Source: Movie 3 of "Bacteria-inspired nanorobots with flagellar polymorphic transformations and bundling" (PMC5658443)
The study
The authors build swimmers from bacterial flagella (isolated from Salmonella typhimurium SJW1103, taken apart and repolymerized) attached by one end to a superparamagnetic nanoparticle 40–400 nm wide, and drive them with a rotating magnetic field. There are no living cells. The flagella can take different helical forms.

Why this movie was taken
To test manual control of swimmers with one flagellum. Flagella are labelled with Cy3 (white, epifluorescence, ×100 objective); the nanoparticle is not visible. After the title card there are three panels: normal form (left), curly form (middle), coiled form (right), each with a small picture above it, apparently an example of the form. Curly and coiled forms were induced with organic solvent. The field frequency is held constant (3 Hz for normal and curly, 8 Hz for coiled) while an operator changes the direction of rotation. Images were acquired at 24 Hz; playback speed is not stated. Scale bar 5 µm.

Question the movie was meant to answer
How does a swimmer of each form move when the direction of the rotating field is changed?

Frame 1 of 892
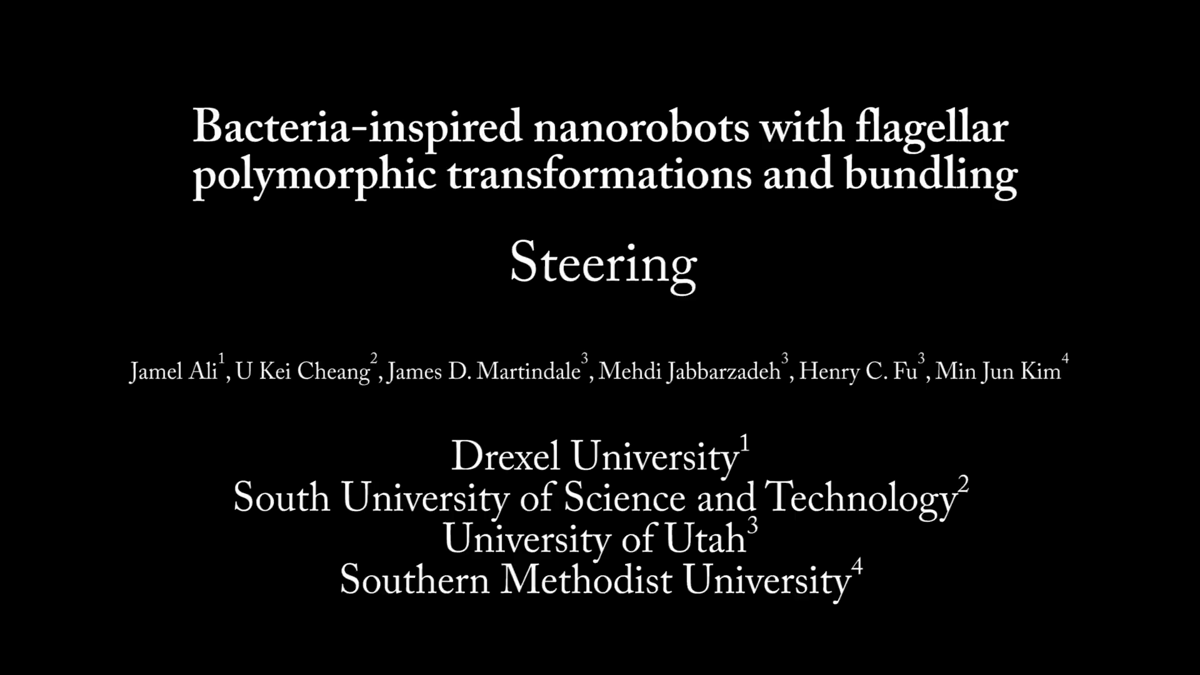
The swimmer here is a bacterial flagellar filament with its engine replaced. Each filament is a helical polymer of flagellin from Salmonella, taken apart and regrown, then attached at one end to a superparamagnetic nanoparticle. In a living cell, the membrane-embedded rotary motor turns the filament through the hook; here a rotating magnetic field torques the particle, which should turn the filament. At this scale viscosity overwhelms inertia, so thrust exists only while the helix turns, and its direction depends on handedness and sense of rotation.

From other work, flagellin subunits switch between two states along 11 protofilaments, and the mix sets the helix: normal is left-handed and curly is right-handed [PMC3605589], with curly having the shorter pitch, while coiled is much wider with a short pitch. Solvent, which induced the curly and coiled forms here, shifts that mix without changing the protein's sequence. Shape should therefore determine how well rotation becomes translation, and the coiled form probably needs its faster 8 Hz drive because it gains less per turn. Redirecting the field tests whether each form can be reoriented and still propel itself.

Only the "Steering" title card is showing, so no flagellum is visible yet and nothing can be said about its shape or motion.

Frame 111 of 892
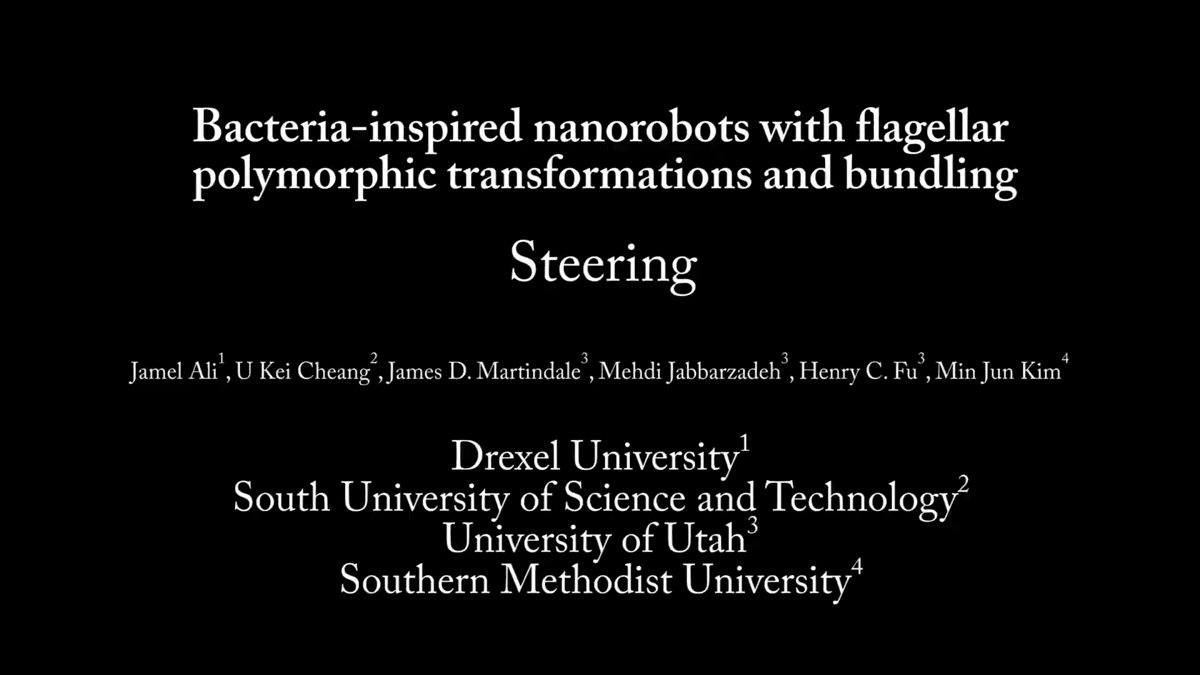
No flagellum has come into view yet: the title card holds unchanged through this interval, so the movie still says nothing about how any of the three forms moves or turns.

One point is worth having ready for the first swimmers. Steering here should work differently from steering in the living bacterium. From other work, Salmonella cannot aim itself; reversing some of its motors breaks up the flagellar bundle, the cell tumbles, and it leaves in a nearly random direction, with chemotaxis only adjusting how often that happens. These swimmers have no receptors or switching motor, so any turn must come from outside. When the operator tilts the field's rotation axis, the magnetic particle should feel a torque that swings the attached filament toward the new axis, against viscous drag. Simply reversing the rotation should instead back the swimmer up, provided the filament keeps its helical form.

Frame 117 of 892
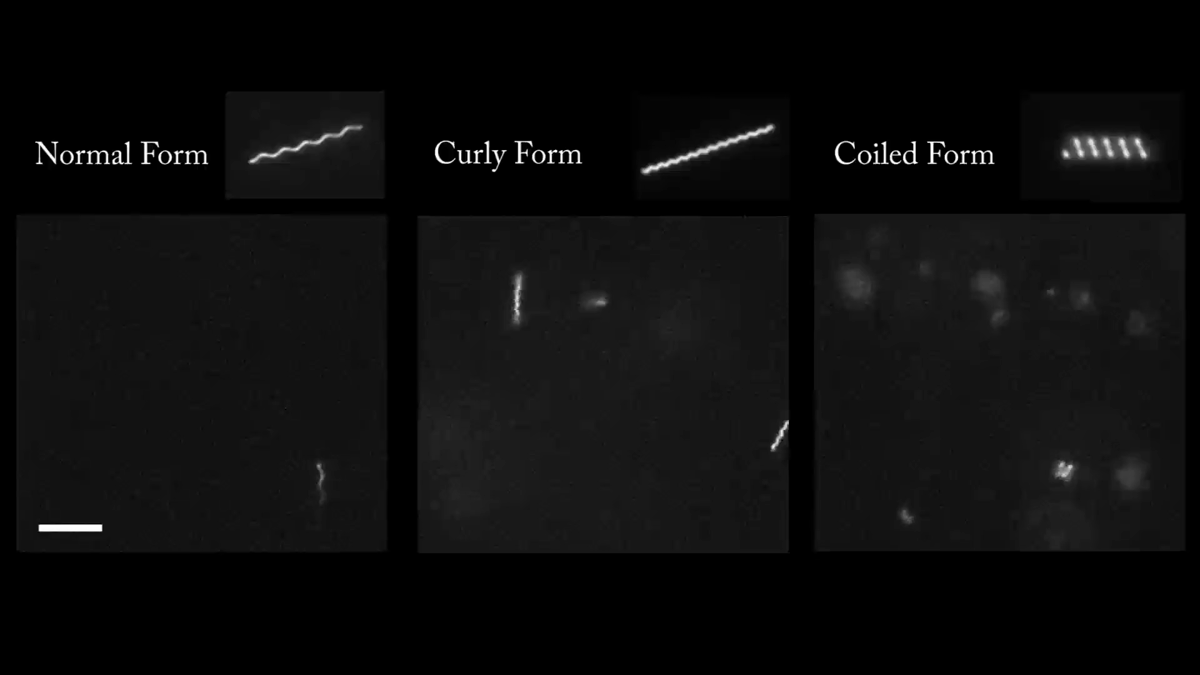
The three polymorphic forms now appear, each made from the same flagellin but with a different helix for the field to turn. The normal swimmer is a filament about 3 µm long with only one or two open waves, fading toward one end as it leaves the focal plane. The curly filament, about 4 µm long, packs in several shorter, shallower waves. The coiled swimmer is probably the compact cluster of bright spots, about 1.5 µm across, where its wide turns stack closely, as the example above it shows side-on. These shapes fit the expected shift in subunit conformations, although such projections cannot reveal handedness.

The curly and coiled fields also hold other labelled objects, many blurred and out of focus. Some may be loose filaments or aggregates; a shared response to the field would suggest a magnetic particle, whereas bulk flow would carry everything together. No displacement or turning is visible yet, so propulsion and steering remain untested.

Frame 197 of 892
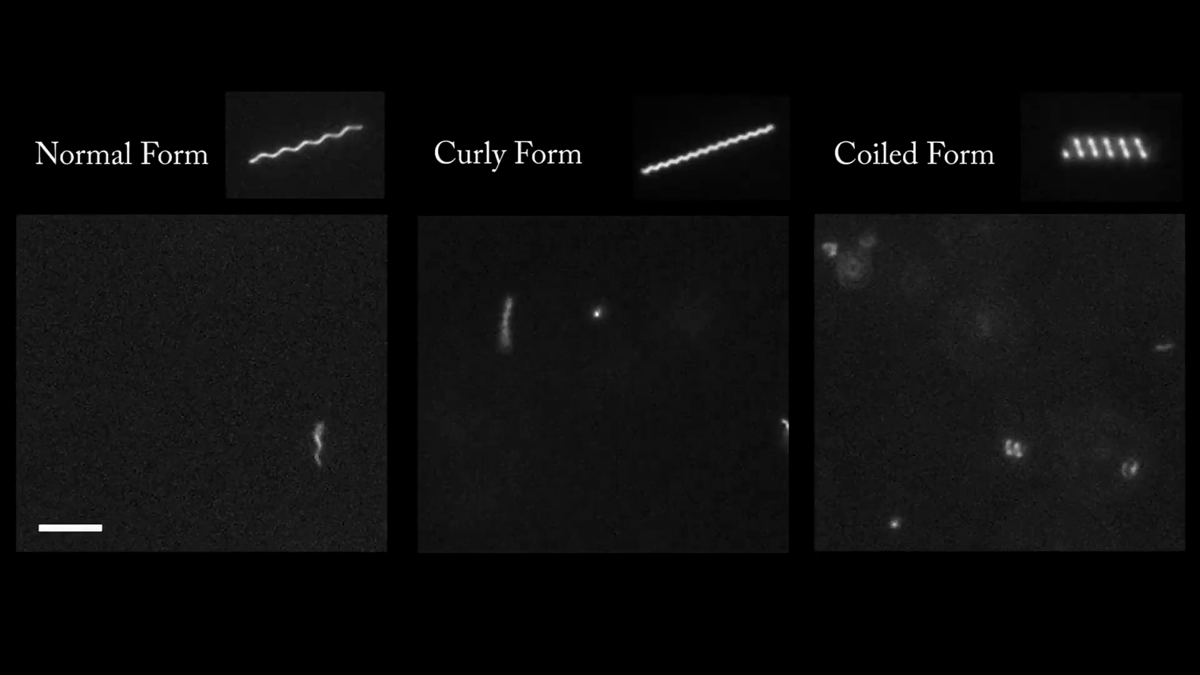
All three forms now translate, and in the normal filament the rotation that drives this can be seen. Its waves run backward along the helix, opposite to its travel, one wavelength of roughly 1.7 µm about every nine to ten frames, as a helix rolling about its axis would show. The filament advances about 3 µm along its own long axis, roughly one body length, while holding its heading. It thus gains only about 0.3 µm per turn, far less than a corkscrew in a solid, because the helix slips through the fluid. The curly filament slides about 2 µm mostly along its axis.

The coiled swimmer covers about 4 µm, fastest early and slowest by the end, so low pitch does not prevent propulsion at 8 Hz. Its nearest neighbour barely shifts, which argues against bulk flow. The curly case is less clean, because a small neighbour wanders and finally drifts the same way.

The coiled swimmer's slowdown could be an early field change, loss of synchrony or a tilt out of plane. The curly filament also tips slightly, with parts leaving focus, probably through thermal or magnetic torque. No swimmer has yet made a clear steered turn.

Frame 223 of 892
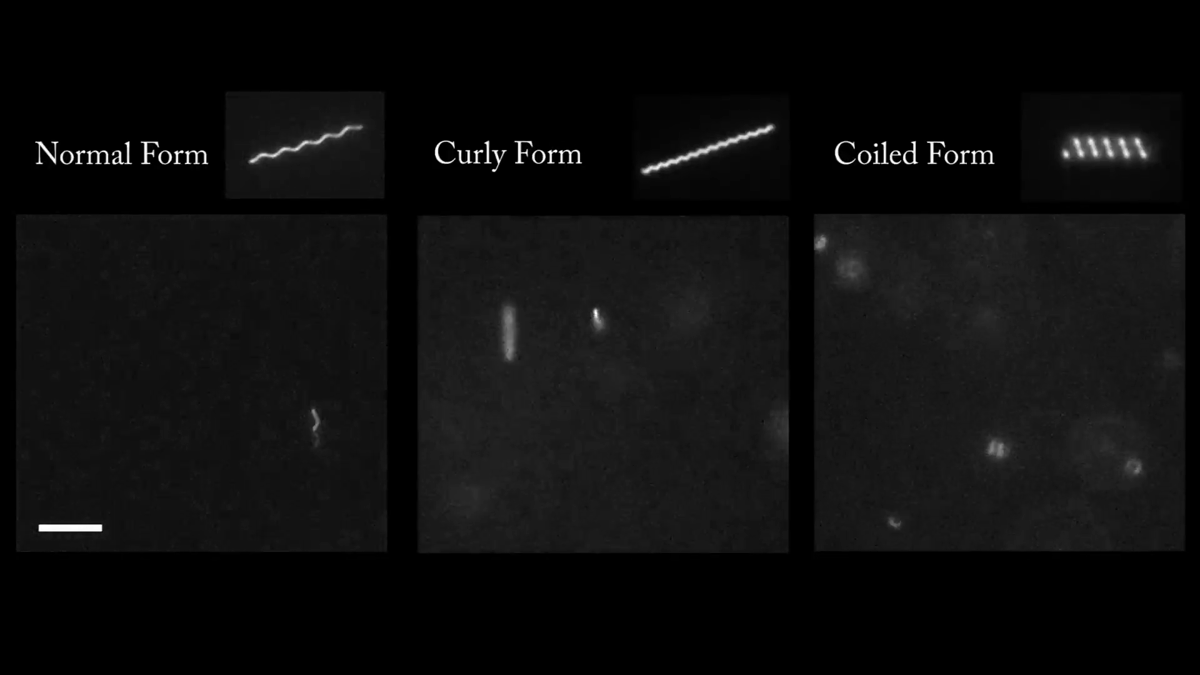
All three forms keep moving along their helix axes at much the same pace as before; the distances are short because the interval is. The coiled swimmer, which had slowed, moves steadily again by about 1.3 µm in the direction its turns are stacked. Its nearest neighbour shifts slightly the opposite way and a lower object stays put, so bulk flow is unlikely. That neighbour appears as a ring, as a coil would when seen nearly end-on, which supports the identification of this form.

The normal filament advances more than 1 µm lengthwise with its trailing end fading, so it is probably tilting out of focus while its helix keeps rolling at an unchanged rate. The curly filament slips about 0.7 µm and blurs, then sharpens; its waves are lost to defocus, not to a shape switch. The spot beside it lengthens in place, probably a short filament tipping over from an end-on view, by thermal motion or magnetic torque. No clear in-plane steered turn has occurred.

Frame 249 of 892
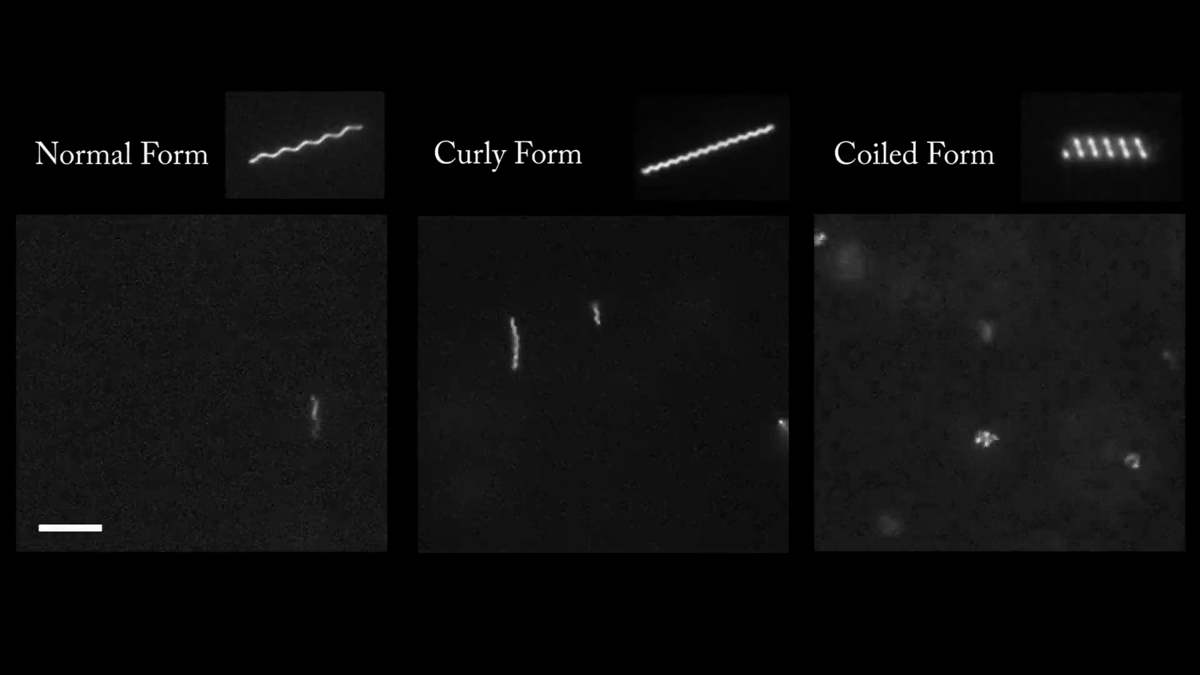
All three swimmers keep creeping, and each holds its helical form, so drive and shape persist but no steered turn has happened. The curly filament slides a little under 1 µm, mostly lengthwise with a small sideways drift, then nearly stalls. As it comes level with the focal plane its short waves reappear at unchanged length, confirming that the earlier blur was defocus.

Its small neighbour is now clearly a short helix, supporting the tipping interpretation. It swings roughly 30° and back while the long filament hardly rotates. If both followed the same field they should turn together, so this is probably thermal: rotational diffusion falls steeply with length. A different magnetic attachment could also explain it.

The normal filament advances just under 1 µm, mostly early. The coiled swimmer moves about 1.2 µm obliquely as its paired turns become a cluster of spots, probably from spinning or tilting about its axis. Nearby objects move differently from it, again arguing against bulk flow.

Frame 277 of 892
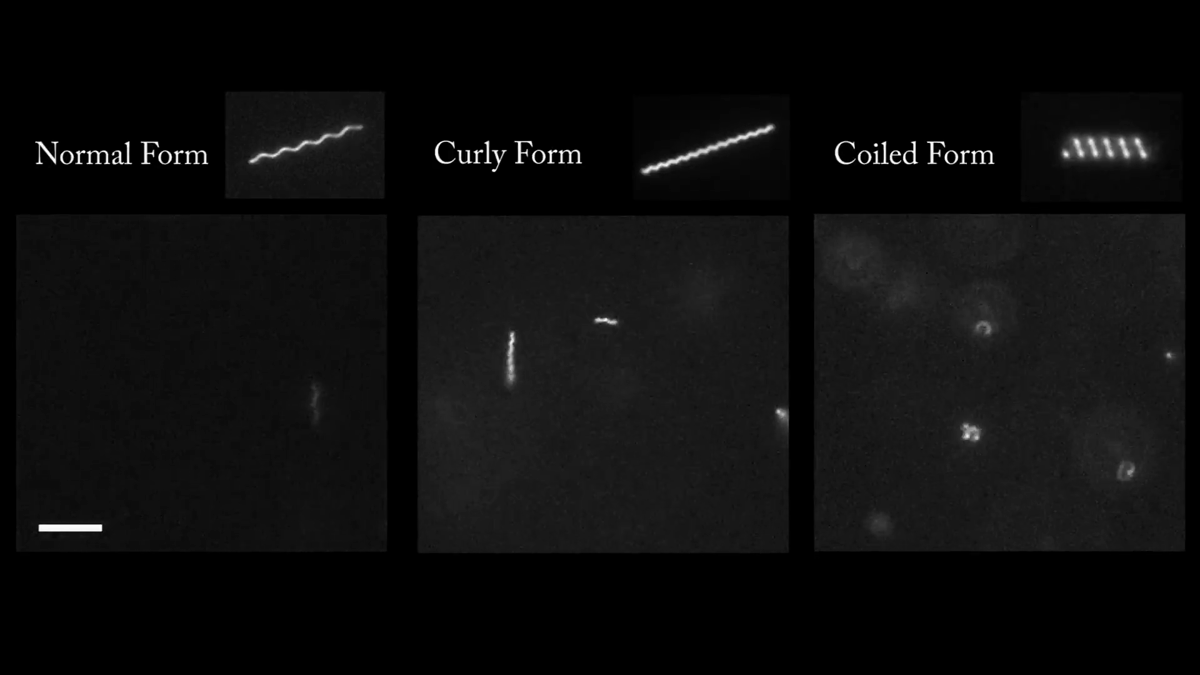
The swimmers keep advancing without a steered turn, while a short curly helix nearby reorients strongly. That neighbour tips out of the focal plane, blurs, and returns about 75° from its starting direction. The long curly filament slides just over 1 µm lengthwise and stays within several degrees of its heading. One field steering both should have turned both, so the short helix is probably tumbling thermally. Drag against rotation rises roughly with the cube of length, so the long filament should wander less anyway; magnetic torque on its particle may also hold its axis.

The normal filament moves about 1 µm along its axis, growing fainter through defocus, bleaching or both. The coiled swimmer also travels just over 1 µm, its spots merging into paired bands and separating again, as a spinning or tilting coil would. Three neighbours now share part of its sideways movement, so my earlier case against bulk flow is weaker: some of its travel may be drift.

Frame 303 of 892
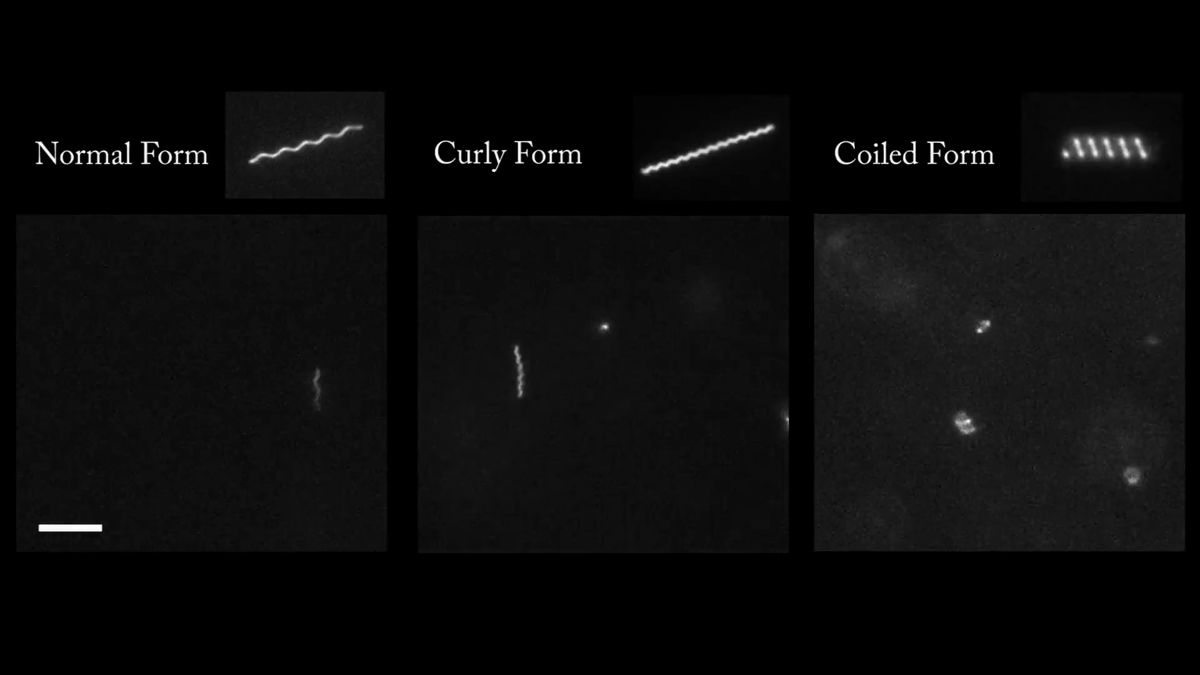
The coiled swimmer makes the movie's first turn. Its bands, until now stacked along its original line of travel, re-form within about eight frames (near frames 281–289) stacked roughly at right angles to that line, and stay so. Its path bends off the old line at the same time as it moves just under 1 µm. A helix swung bodily round to a new axis would look like this, whereas a reversed rotation would have left the stack where it was. The swing is abrupt and then holds, so magnetic torque from a redirected field is much likelier than thermal tumbling, although the field itself is not shown.

The neighbouring ring barely shifts but becomes two spots, as a coil turning from end-on toward side-on would. Another neighbour moves the opposite way and a third goes with the swimmer, so uniform drift is a poor explanation, although local or individual motions could contribute.

The normal and curly filaments keep their headings. The normal one gains about 1.2 µm, and its open waves sharpen again, so much of its earlier fading was defocus rather than bleaching. The curly filament slides about 1 µm, levels into focus and tilts only about 6° in the plane, within ordinary wobble. Its short neighbour tips until it is nearly end-on, most likely by thermal tumbling.

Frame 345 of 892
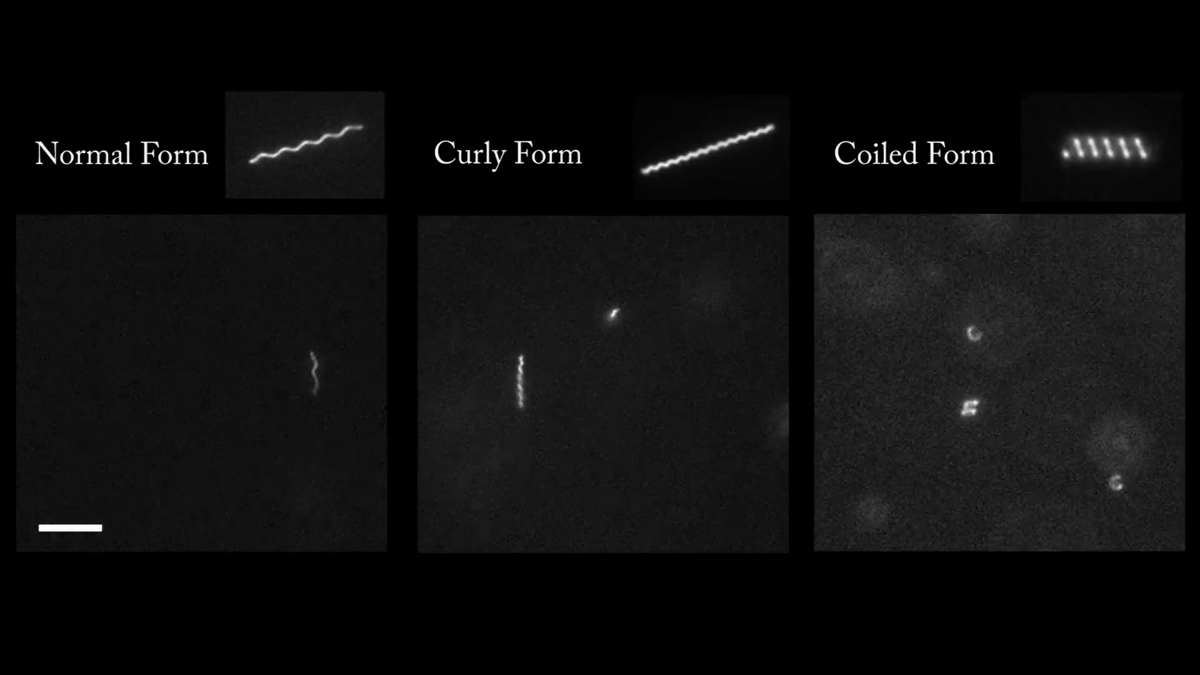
The swimmers keep drawing net travel from their turning helices, and the case against drift is now stronger. The coiled swimmer gains about 1.3 µm roughly along its newly oriented stack of turns, so it swims on along the axis it swung to, while the two coiled neighbours shift 1 µm or more in nearly the opposite direction. The curly filament slides about 0.8 µm lengthwise while its short neighbour goes the other way. The normal filament gains about 1.2 µm along its axis.

The nearest coil tumbles from an arc to an edge-on line and then to an open ring, as a piece of about one turn would. The coiled swimmer mostly shows its turns side-on, so they are not following a common rotation; the fragment is probably tumbling thermally. The swimmer's two bands lie roughly 0.7 µm apart, so the pitch of this form is short but usable.

The curly filament's trailing or leading end briefly blurs, and its small tilt largely reverses, favouring wobble over steering. Neither the normal nor the curly form has yet made a steered turn.

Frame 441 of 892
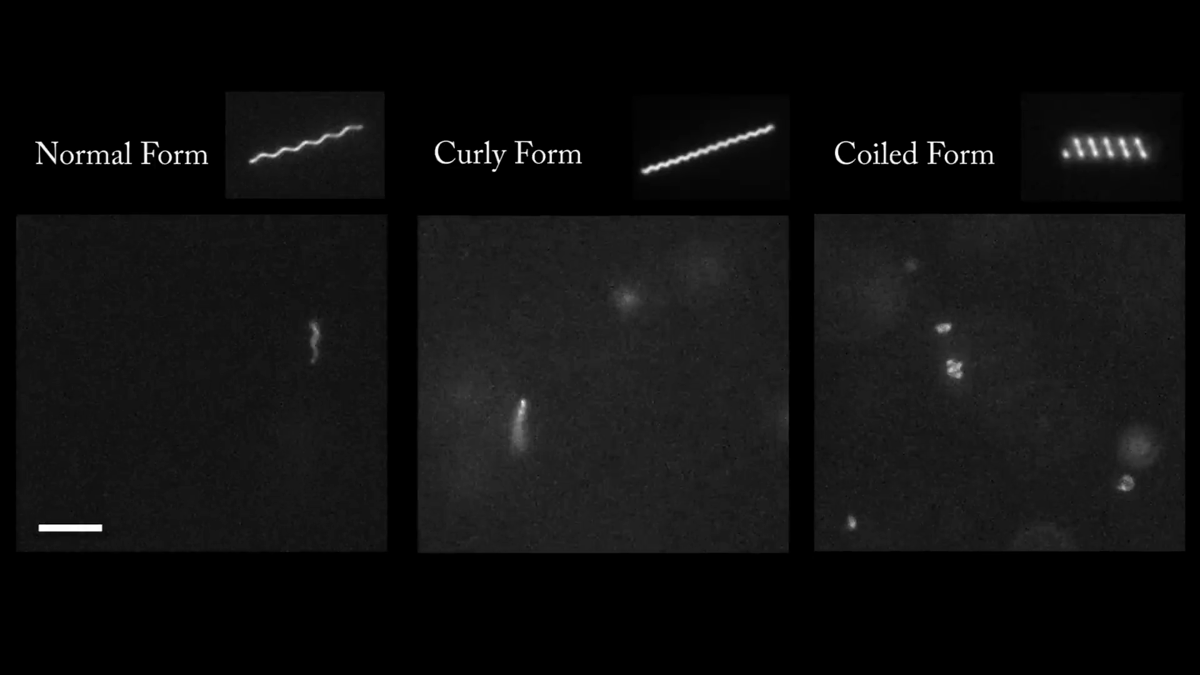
All three helices keep converting rotation into lengthwise travel, with no steered turn in this interval. The normal filament advances about 2.5 µm, as steadily as before, while the curly filament covers about 3.5 µm, faster than in the interval just before. The coiled swimmer moves about 3.4 µm along its stack. The normal helix still rolls once every nine to ten frames, so it gains about 0.25 µm per turn. If the other panels run on the same clock and each helix follows its field, the curly form gains about 0.35 µm per turn and the coil, at 8 Hz, only about 0.13 µm, supporting the idea that the coil gains least per turn.

The coil blurs to a disc midway, then its bands return, as if it tips toward end-on and recovers. It closes on its nearest neighbour, so it swims relative to the fluid, though their shared sideways shift may be local flow.

The curly filament rocks several degrees both ways, probably thermal wobble or precession around an imperfectly aligned particle. Its leading end finally leaves focus, which could begin an out-of-plane turn; the normal filament's leading end did likewise but recovered.

